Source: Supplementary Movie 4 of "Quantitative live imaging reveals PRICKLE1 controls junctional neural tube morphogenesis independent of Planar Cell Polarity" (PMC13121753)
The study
The authors film living transgenic quail embryos at the junctional zone, the region between the primary and secondary neural tube, and test what the protein PRICKLE1 (PK1), a core planar cell polarity protein, does there.

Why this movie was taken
It compares cell movement with and without PK1 knockdown. Embryos (TgT2(CAG:NLS-mCherry-IRES-GFP-CAAX)) were electroporated at about the 1-somite stage so that some cells carry a scrambled control miRNA (left, "Control") or a miRNA against PK1 (right, "PK1 KD"), each with the nuclear label H2B-miRFP670. Labelled nuclei were tracked by confocal imaging from about the 7-somite stage. Lines are cell trajectories, coloured by mediolateral displacement ("Displ", red 0 µm to blue 60 µm). Pink triangles mark the node; the dotted line below each is not explained, but is probably the midline. The printed clock runs from 0 to 180 min; imaging intervals were usually 5–10 min. Each panel has its own scale bar, of different drawn length; the 50 µm label is printed once.

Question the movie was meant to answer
How do junctional zone cells move along the mediolateral axis, and does PK1 knockdown change this or not?

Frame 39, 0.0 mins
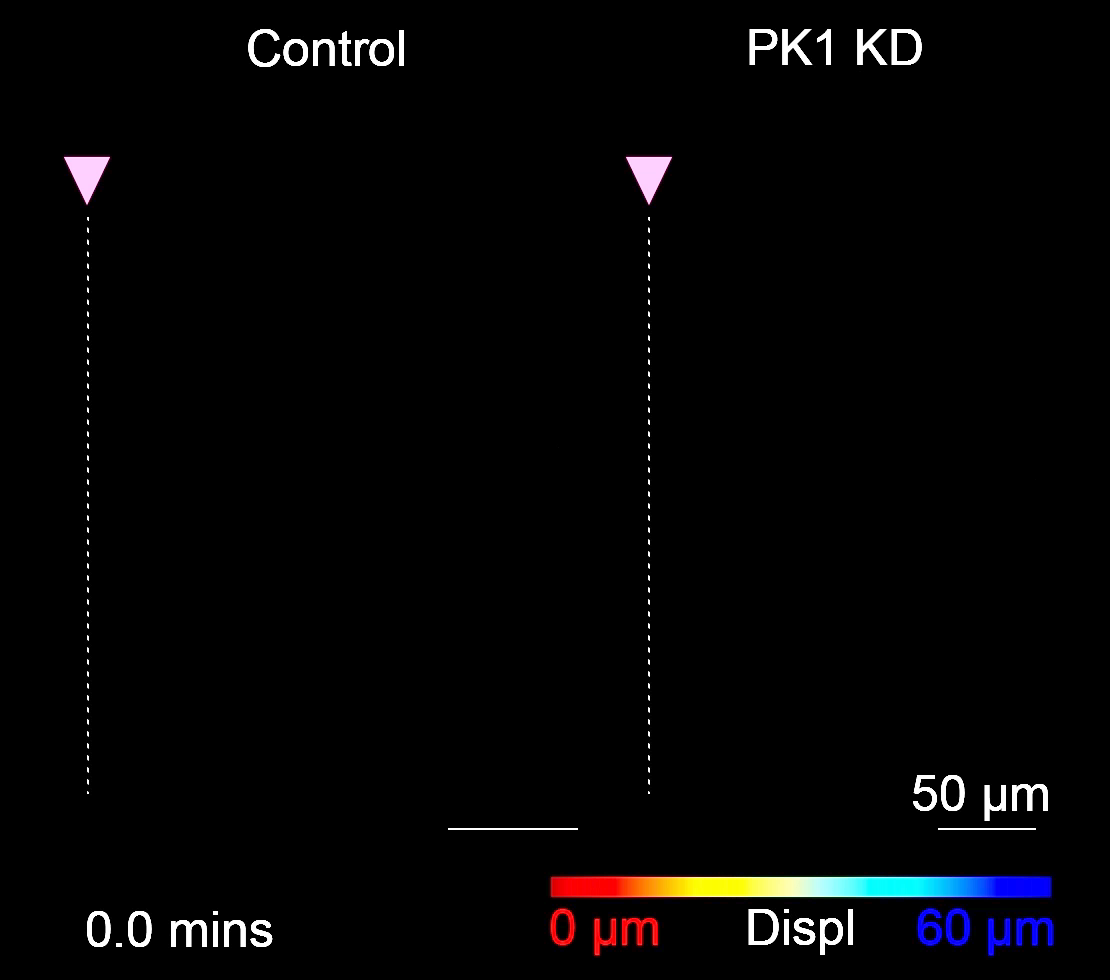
The junctional zone is the stretch of caudal embryo where two ways of building a neural tube must meet: anteriorly the neural plate folds up as an epithelium, while posteriorly mesenchymal cells gather into a cord that later hollows out. From earlier chick work, cells ingressing at the node-streak border supply this region, and PRICKLE1 is needed for the process (PMC11620743). In planar cell polarity, PRICKLE1 works with VANGL at one face of the cell, opposite Frizzled and Dishevelled. In other vertebrate neural plates, Prickle gathers at shrinking junctions in step with pulses of actomyosin, and losing this polarity stops contraction being oriented (PMC9987952), so cells no longer converge properly on the midline.

The experiment asks whether cells depleted of PRICKLE1 still move mediolaterally as control cells do. Knockdown is mosaic, so labelled cells may also be carried along by unmodified neighbours; displacement alone cannot separate active migration from passive transport.

At 0 min no cell has a trajectory in either embryo, because a path needs at least two time points; the empty field does not mean absent or immobile cells. Only the node and the probable midline behind it are marked. The panels differ in magnification, so drawn track lengths will not compare directly.

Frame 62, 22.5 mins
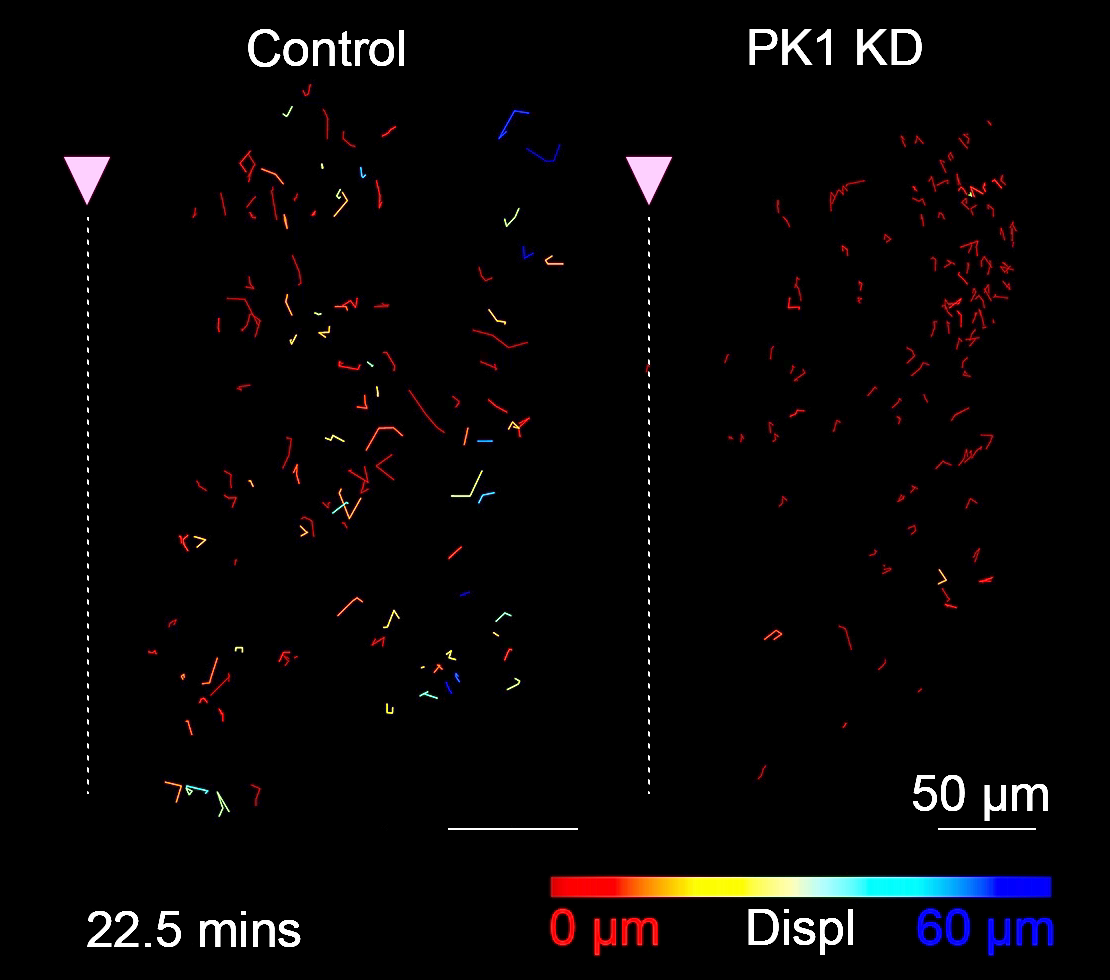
Labelled cells in both embryos are already moving, but over these first 22 minutes neither set converges: paths are typically 8-9 µm long, net shifts about 6 µm, and the average medial shift is close to zero. PRICKLE1-depleted cells therefore have not simply lost motility. Such wandering probably mixes protrusive activity, jostling by neighbours and nuclear movement within cells.

The two embryos already differ in how alike their cells move. Control cells head in nearly all directions, whereas knockdown cells share a headward shift of about 4 µm in the first 15 minutes. A step taken together by cells across the field is more likely a shift of the whole tissue or specimen than separate decisions by cells.

The coding gives each cell's displacement over its whole track, since control tracks only a few micrometres long already carry values near 60 µm. It must also be signed, because a control cell that has already gone about 20 µm laterally is coded at zero. Read that way, many control cells, especially lateral ones, are destined for substantial medial shifts, whereas nearly all knockdown cells, including the dense lateral group, will make little medial progress or go laterally. PRICKLE1 may be needed for sustained medial progress, though starting position could contribute.

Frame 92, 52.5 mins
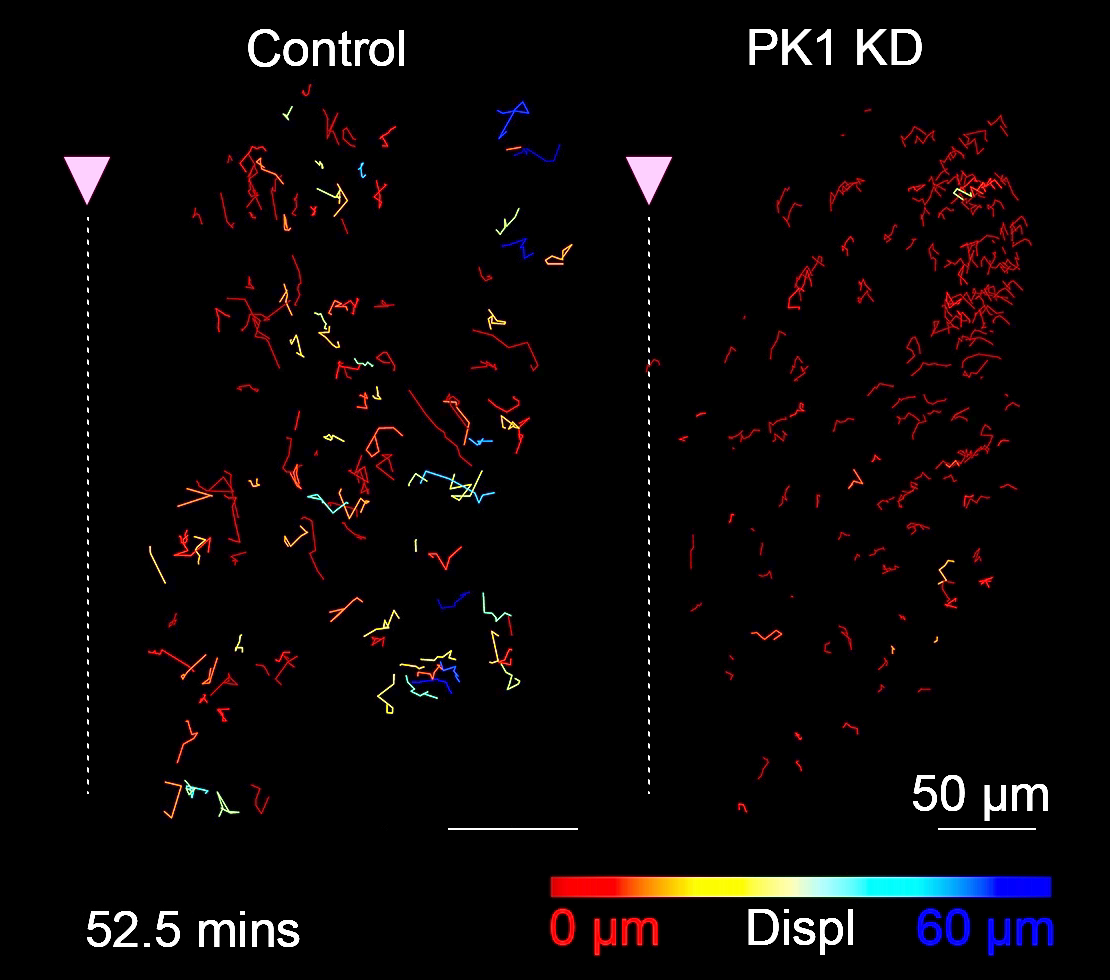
Control cells are now splitting into different behaviours, and convergence begins in posterolateral tissue. Cells there average about 6 µm medially in this half hour, and one lateral cell has advanced almost 30 µm, while most other regions show little net medial shift. Others travel mainly tailward, and a few have gone some 25 µm laterally. Tracked cells are drawing closer across the midline axis without spreading apart along the body axis, so the tissue narrows here without visible lengthening.

PRICKLE1-depleted cells also keep moving, but together and the wrong way: about four steps in five are lateral, and cells from near the midline to the outer edge shift some 6 µm away from the midline on average. Only the most posterior cells partly escape this. Because neighbours and distant cells move alike, with no measurable change in their mediolateral spacing, this is better read as a shift of the whole tissue or specimen than as cells that have lost orientation. A recoil of unconverged neural folds or simple drift could produce it; the tracks do not say which. What is missing in the knockdown embryo is the control pattern, in which lateral cells approach the midline faster than medial ones.

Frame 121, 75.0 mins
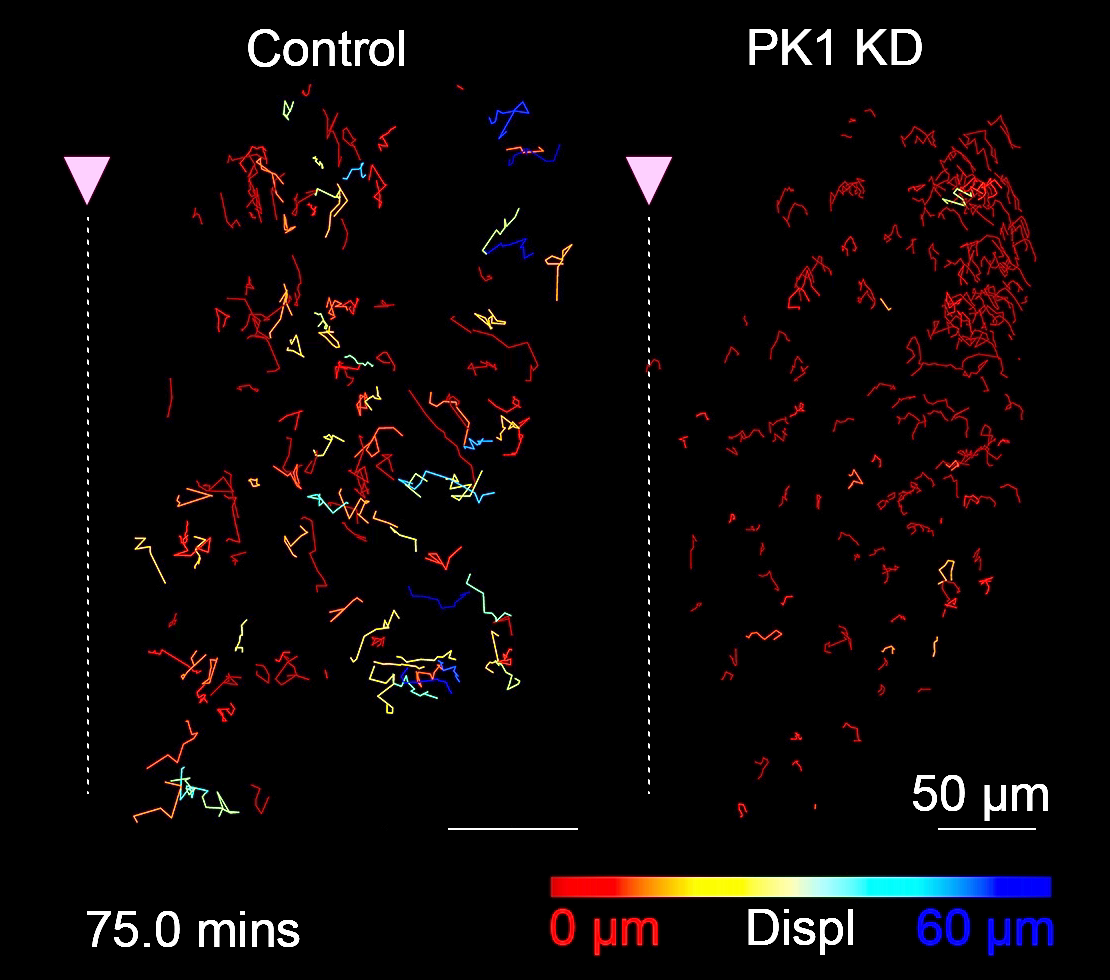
Medial convergence in the control embryo is becoming more persistent, especially in posterolateral tissue. One cell there has extended its path to roughly 20 µm toward the midline, neighbours have made similar or shorter medial runs, and another moves medially while also heading anteriorly. Nearer the node, a lateral cell keeps advancing medially while one beside it turns tailward, so convergence is a bias among varied movements: over half of control steps are now medial and about a third lateral. That pattern would suit cells repeatedly exchanging neighbours, though nuclear tracks cannot show junctions remodelling.

PRICKLE1-depleted cells remain motile, but their shared lateral shift has stopped and turned into a shared tailward one of about 6 µm. The turn appears in cells near the midline, in the dense lateral group and far posterior, so many paths bend at nearly the same time into matching arcs. Whole-tissue transport, perhaps from node regression, or specimen drift fits this better than cell-by-cell steering. On top of it medial gains are few: two anterolateral cells move about 5-8 µm inward, while most cells make none.

Tracks begin and stop at different times, so an unchanged path may be a cell lost to tracking rather than arrested.

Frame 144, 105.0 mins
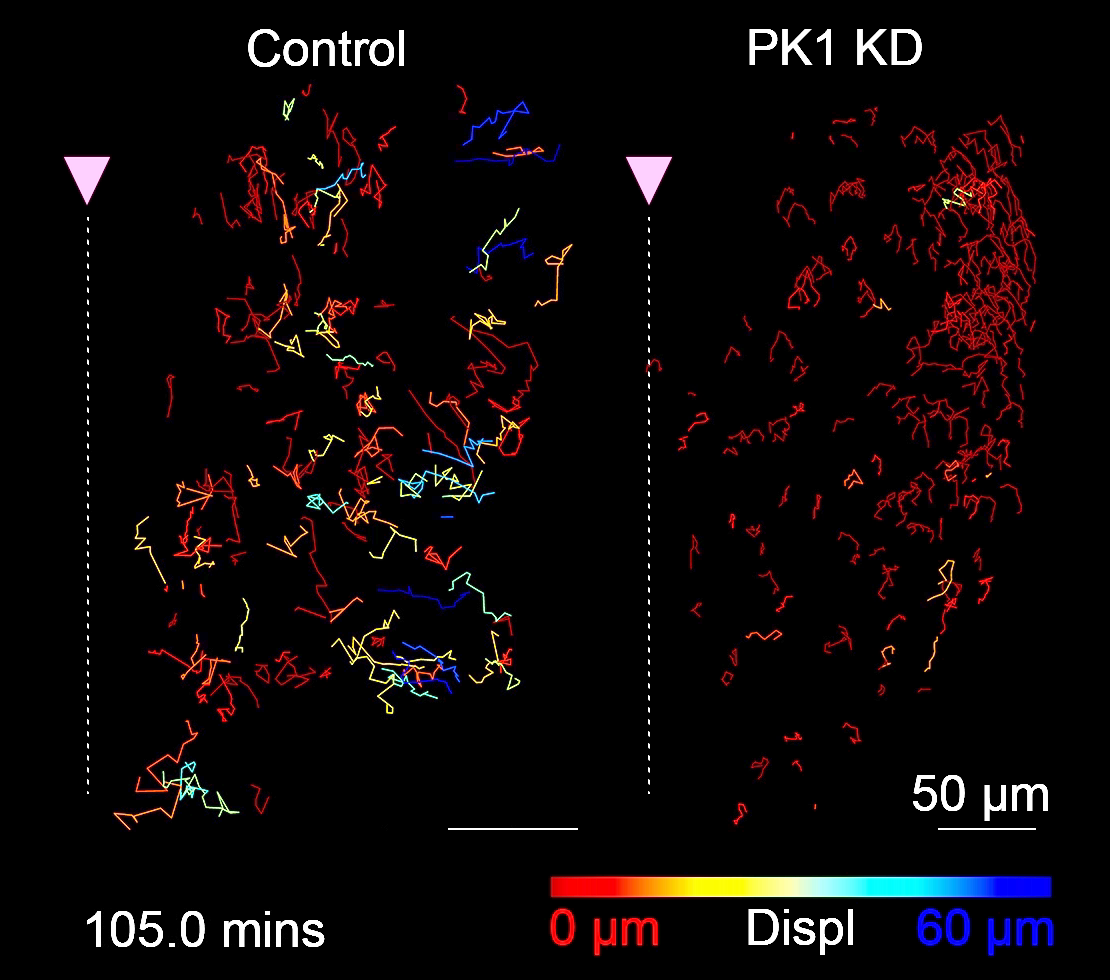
Medial convergence in the control embryo now includes sustained runs by lateral cells, both beside the node and further posterior. One anterolateral cell has carried its path to about 40 µm toward the midline, and a posterolateral one to about 35 µm. Between them, a cell first went tailward, then turned and advanced nearly 20 µm medially. Neighbouring control cells still loop or barely advance, so uniform drift of the embryo cannot explain these runs; cells probably slip past one another, as intercalation requires. These runs bear out the high displacement coding of the cells concerned.

PRICKLE1-depleted cells keep moving, but mostly tailward and together: close to nine steps in ten run that way, carrying cells about 7 µm in this half hour. The shift is largest at the outer edge, near 9 µm, yet cells close to the midline move about 5 µm too, and medial gains average only about 1 µm. Control cells show little net axial movement over the same period. The tailward paths therefore do not show that knockdown cells keep an axial motility of their own; a tissue carried by node regression, by unmodified neighbours or by drift of the specimen would look the same. The difference that survives any uniform shift is the lack of long medial runs.

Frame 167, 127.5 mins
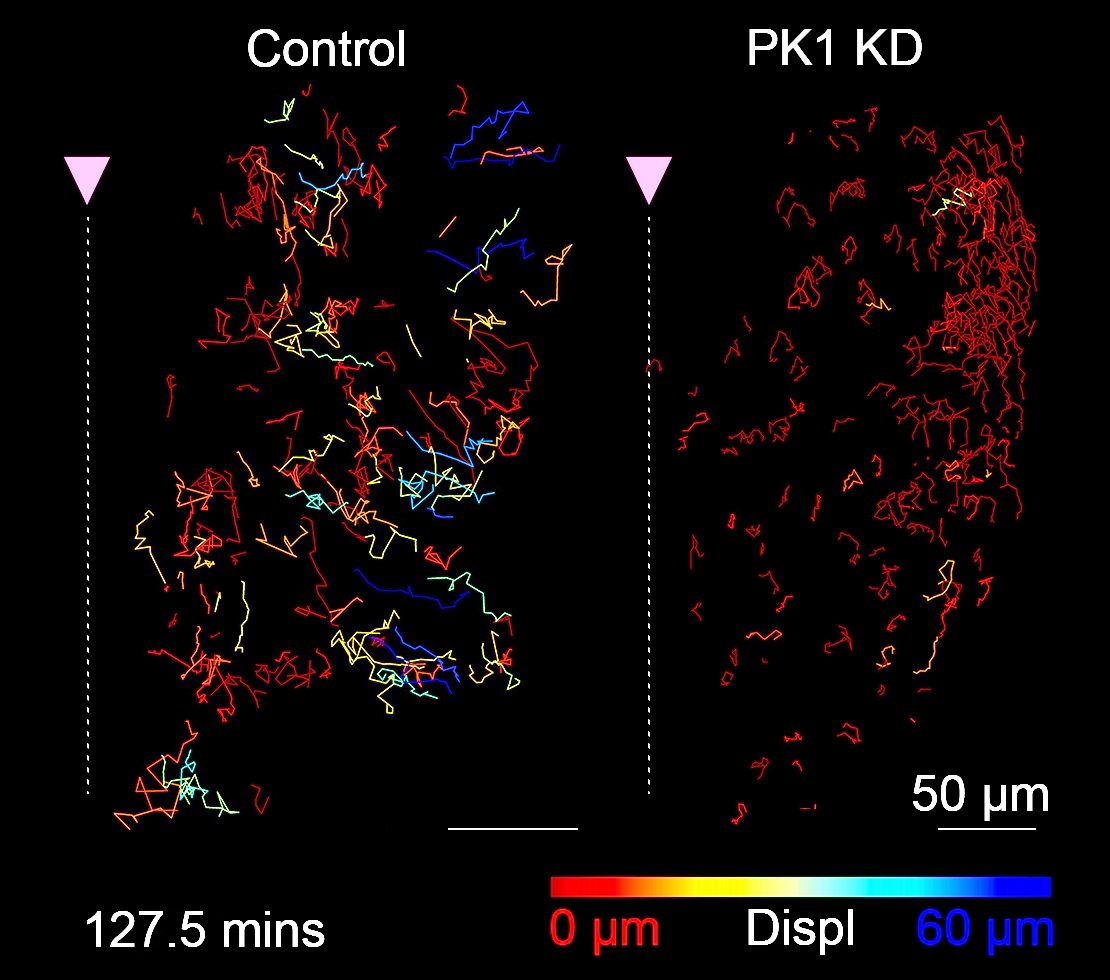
Control cells keep converging, and several of the most persistent runners now also bend headward. The cell that had run about 35 µm medially in posterolateral tissue reaches roughly 45 µm while veering anteriorly, and a runner in the cluster behind it does the same. Many neighbours at middle and posterior levels share this headward bend, by about 5 µm among posterolateral cells, while anterolateral cells edge tailward; the bend is probably a regional tissue flow, gathering cells along the axis rather than spreading them. It argues against simple tailward drag by the regressing node, unless the images are registered to the node. More anteriorly, a lateral cell gains some 15 µm medially, about half of it between 112.5 and 120 min. Such uneven progress could reflect successive neighbour exchanges, though a tracking jump could look similar.

Among PRICKLE1-depleted cells, medial progress is not absent: an anterolateral cell and two posterolateral ones each gain about 5-10 µm, one of them turning medially after heading tailward. The shared tailward shift is fading, lingering mainly in the anterolateral group at about 4 µm. Once most cells are no longer being carried in one direction, a few inward steps become visible, yet they are rarely strung together into long runs.

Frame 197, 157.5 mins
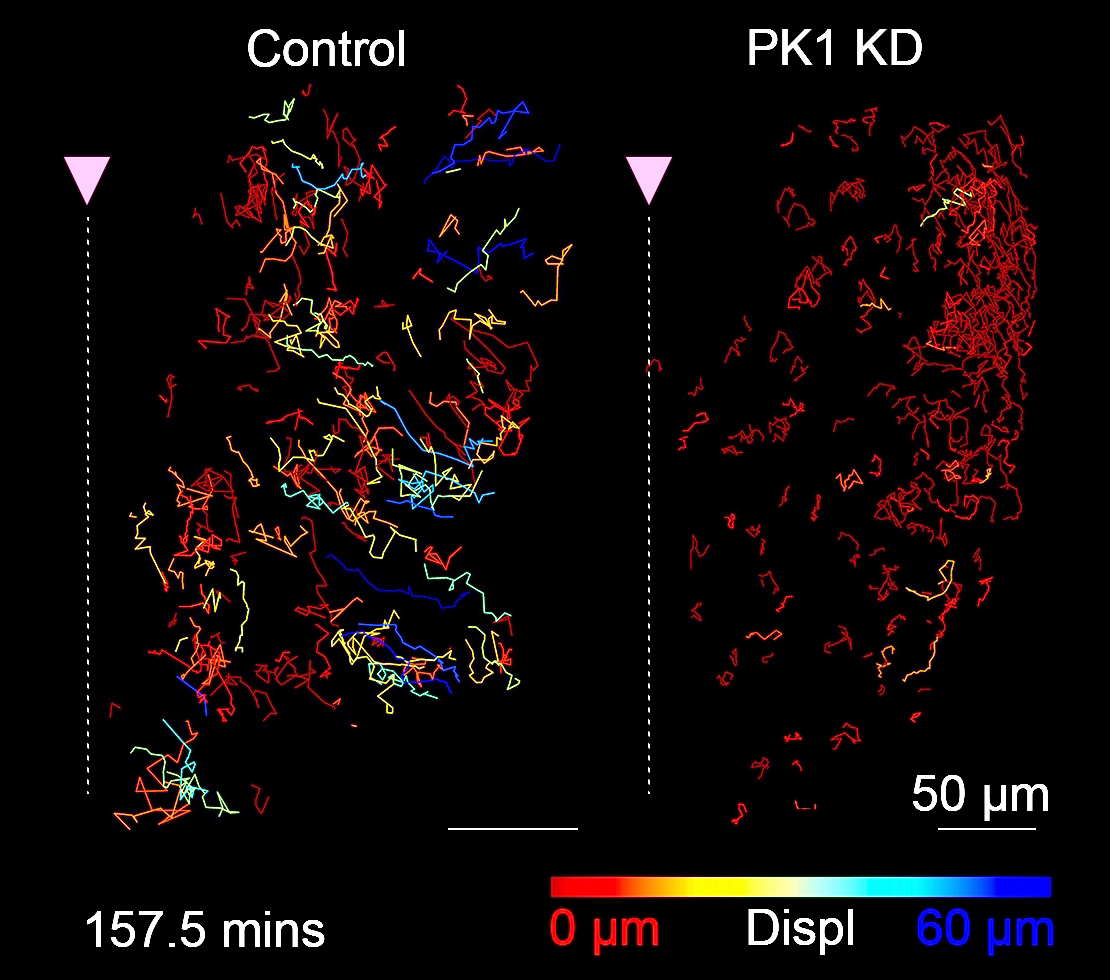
Control cells at several levels behind the node are still converging on the midline, so directed movement has lasted more than two hours. The long posterolateral runner gains another 11 µm, reaching about 55 µm medially, and a lateral cell further anterior gains a similar distance by 150 min, then pauses. In the most posterior cluster, two cells close to the midline also move 10-13 µm medially, so convergence is not confined to lateral tissue. The runner just behind the node instead loops back, showing that persistence can lapse.

Axial directions differ: some posterior runners angle headward, while one at node level angles tailward. Tracked cells thereby draw together along the axis, by about 6% per hour, so this part of the tissue is converging without lengthening.

PRICKLE1-depleted cells now also shift inward a little. The same few anterolateral and posterolateral cells gain about 5-9 µm medially, and the cells still tracked average some 3 µm, close to the control average for this half hour. Their mediolateral spacing does not measurably tighten, so part of this may again be passive carriage by the tissue or by unmodified neighbours; incomplete knockdown is the other likely source. The two embryos differ here in their longest runs more than in average speed.

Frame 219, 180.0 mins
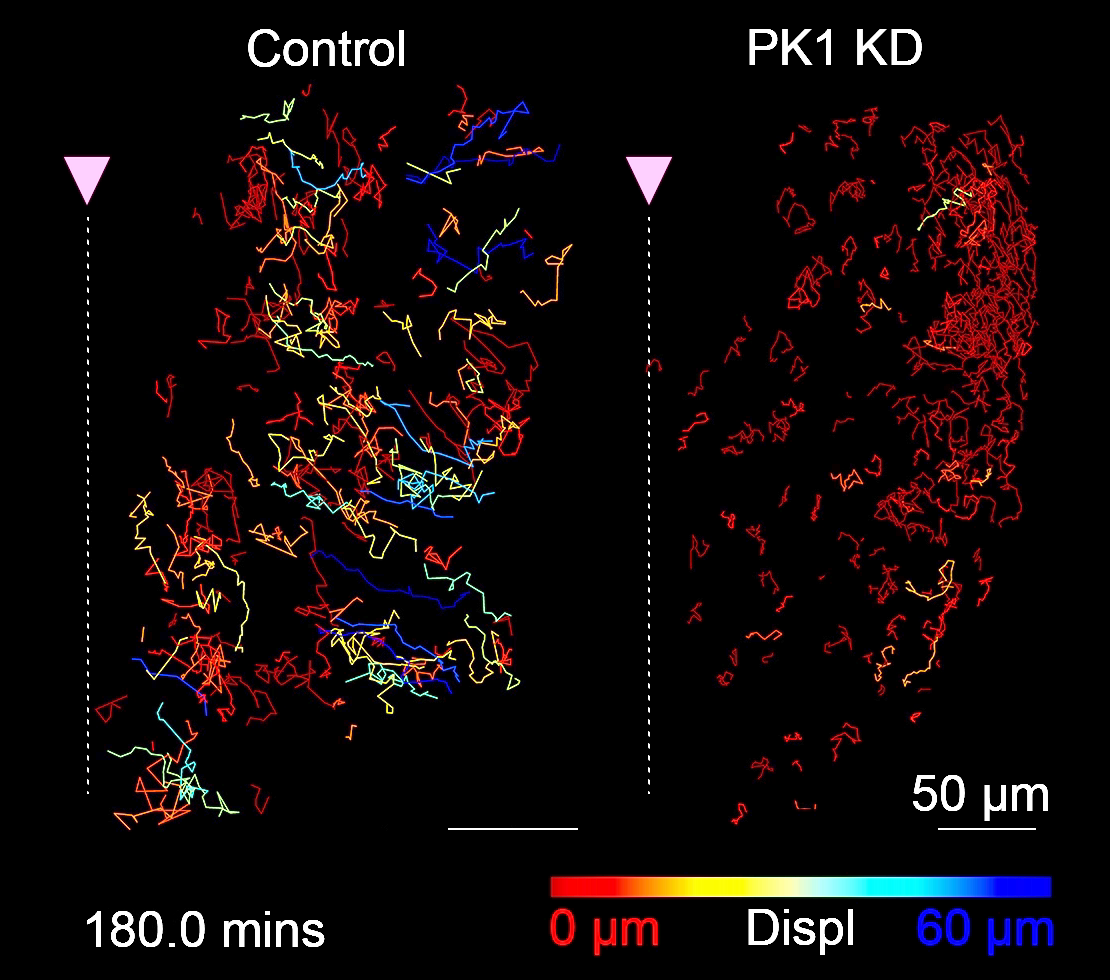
Control cells keep converging to the end of the recording, now including cells already close to the midline. The long posterolateral runner adds about 5 µm, ending roughly 60 µm medial of its start, as its coding predicted. Nearer the midline, one cell gains some 17 µm, about 10 of them by 165 min before it slows, and another behind it comes within about 10 µm of the midline. A cell that first travelled headward turns medially, so axial movement can feed into convergence. Pauses and bursts suit intermittent neighbour exchange.

PRICKLE1-depleted cells add little: one anterolateral cell gains only about 3 µm, and the dense lateral group makes no visible medial progress. Because some tracks may have ended, this does not prove arrest; earlier movement argues against lost motility. Overall, knockdown strongly reduces mediolateral displacement, probably by impairing polarised protrusion or junction contraction. One embryo per condition and different starting positions limit that inference, and tracks cannot identify the mechanism.

